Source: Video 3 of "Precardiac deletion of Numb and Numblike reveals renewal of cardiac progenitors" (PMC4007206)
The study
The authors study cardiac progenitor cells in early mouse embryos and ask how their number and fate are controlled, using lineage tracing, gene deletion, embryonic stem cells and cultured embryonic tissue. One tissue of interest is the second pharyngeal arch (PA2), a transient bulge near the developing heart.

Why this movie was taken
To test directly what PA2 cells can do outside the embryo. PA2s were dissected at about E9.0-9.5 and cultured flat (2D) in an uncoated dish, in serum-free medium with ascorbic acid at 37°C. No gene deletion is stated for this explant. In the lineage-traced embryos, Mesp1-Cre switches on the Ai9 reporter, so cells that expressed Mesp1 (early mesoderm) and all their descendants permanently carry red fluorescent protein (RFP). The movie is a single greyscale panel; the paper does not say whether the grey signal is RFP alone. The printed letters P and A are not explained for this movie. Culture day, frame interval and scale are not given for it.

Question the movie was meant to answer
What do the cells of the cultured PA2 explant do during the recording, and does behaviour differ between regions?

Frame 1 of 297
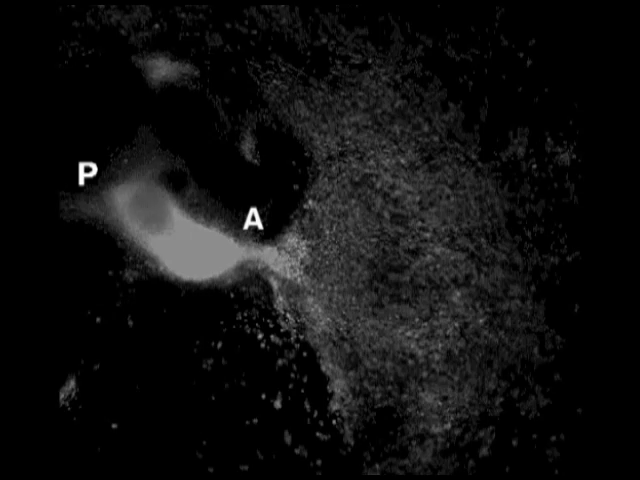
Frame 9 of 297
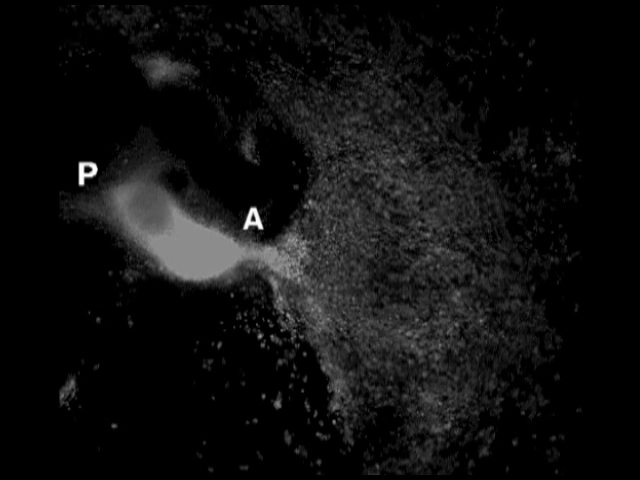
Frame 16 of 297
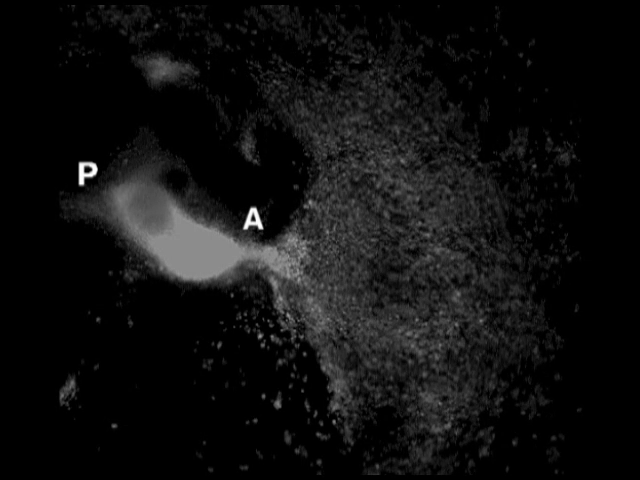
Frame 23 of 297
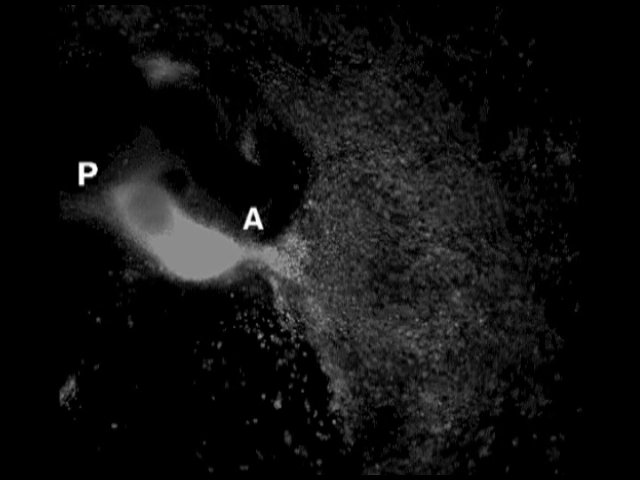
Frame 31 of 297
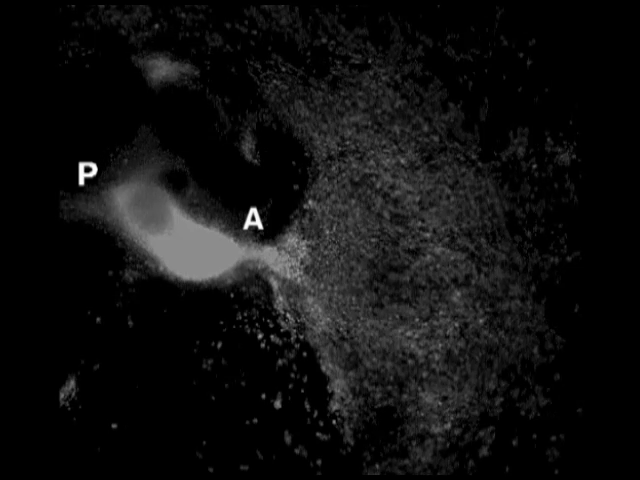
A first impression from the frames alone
Contraction starts only in cells that have spread out of the arch, not in the compact arch remnant. Frames (measured in the notes): at frame 17 the inner sheet shortens toward one focus and recoils within a few frames. The near side of the mass only follows, less with distance, and no twitch starts at its textured margins. Knowledge: second heart field progenitors are kept undifferentiated near the heart and become muscle after leaving. Inference: intact arch tissue at P may still hold back differentiation while the cells that left it have become beating cardiomyocytes. One explant, no muscle marker and a bright, featureless core in the mass limit confidence.

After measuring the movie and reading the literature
Visible beating starts outside the arch remnant
In one cultured piece of embryonic tissue that supplies heart cells, the single filmed twitch arises in a strip of cells that have spread out of it, and the measurable parts of the compact remnant are only tugged along, in line with what the source paper already reports.

The second pharyngeal arch is proposed to keep early heart cells immature until they leave. Does the twitch in this cultured arch arise only in cells that have left?

The limits come first. The decisive tests, calcium imaging of the core and troponin staining of the same explant, cannot be run on a movie. The film itself is one short clip, with one twitch, played about ten times: noise grains recur every 30 frames as strongly as between neighbours, and some frames 150 apart are identical. Of the mass, 207 of 341 points could be measured; its bright core is blank.

Within those limits the observation holds. Between frames 16 and 17 a strip of inner sheet draws together by about 1.7% and largely relaxes by frame 19. Half of the inner-sheet points (231 of 462) shorten by more than 1%, against 4 of 207 in the mass. Surrounding cells converge on the strip while debris stays still. The neck is stretched and the mass is displaced less with distance, as expected of tissue pulled from outside. Three measurements are less tidy: a dim patch on the mass's upper shoulder reads as shortening but does not relax with the twitch and also drifts in quiet frames; the lower edge returns incompletely; and the smallest displacements are near the error.

In the second explant, filmed in 3D, beating cells outside the compact tissue shorten (44 of 175 and 39 of 118 points), and no compact-tissue point does (0 of 269). Only a corner of that mass is seen.

The source paper already says migrated cells contract by day 4 and that progenitors differentiate on leaving the arch. Figure 3F'' appears to show the same field with the beating area bracketed over the sheet and pa2 on the mass. The restraint idea is the authors' own, supported by feeder cultures of ES-derived cells; a commentary repeats it. The movie does not test it: a remnant of non-cardiac cells, or one too stiff to move, would look the same. A pink tint over pa2 in Figure 3G even leaves room for some muscle there.

What is left is small: the neck is stretched passively, and the active strip is narrower than the bracketed area, with the farther sheet nearly still (1 of 624 points) although distant outgrowth in Figure 3G is troponin-positive. From one looped twitch that is only a lead. A longer raw recording with calcium imaging and staining would decide it.

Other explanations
1. The mass also contains muscle, hidden by thickness and the clipped core. For: core unmeasured; pink tint over pa2 in Fig 3G; Fig 3I traces say 'PA2 explants' with no region. Against: 4 of 207 measured points shorten by more than 1%, neck stretched. About 30% that some muscle is present; about 12% that it beats in this clip.
2. The remnant is mainly cells without cardiac potential, or too stiff or poorly nourished to move. For: nothing in the movie excludes it; arch mesoderm also makes head muscle (established knowledge; the paper's PA1 explants make myotube-like cells). Against: PA2 feeder cells lower troponin-positive progeny from about 18% to about 6% (n = 3), which favours restraint but in ES-derived cells, not in this remnant. About 35%.
3. Spreading flat, not leaving the arch, permits differentiation. For: beating is in the flat sheet. Against: emigrants in 3D Matrigel beat as well (Video 2). About 20%.
4. Contaminating outflow-tract muscle. Against: authors report no Nkx2.5+ cells at dissection; Nkx2.5-GFP not visible at days 0 and 2, visible at day 4. Below 5%.
5. Drift, focus or codec artefact. Against: debris and outer sheet move 0.02-0.06 px while the strip moves 0.5-0.9 px in converging directions. Below 2%.
Rivals 2, 3 and restraint overlap, so these figures need not add up to one.

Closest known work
PMC4007206 (opened, passages and figures): the source and nearest result. Same: beating in migrated cells, differentiation restrained in PA2. Left over: displacement measurement, passive stretch of the neck, width of the active strip.
PMC4007203 (opened in full): commentary stating that some PA2 cells migrate out of explants and become cardiomyocytes, and that PA2 cells keep progenitors immature; no regional movie analysis.
PMC8599455 (not opened, abstract): cardiopharyngeal mesoderm able to make cardiac and head muscle; bears on rival 2.

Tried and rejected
Dense optical flow gave wild vectors in the textureless core and dark background; replaced by window tracking with a texture threshold and synthetic-shift control. Phase correlation failed on a software argument; replaced. The regular beat over 297 frames was rejected as evidence of rhythm because the clip loops. Component traces in Video 2 oscillated even in the quiet field, so beat-averaged displacement and area change were used. Looping of Video 2 is not shown: no identical frame pairs at the six lags checked, though intervals are very regular (10-11 kept frames). My first reading of the mass as free of any shortening was too clean; the shoulder patch is now reported.

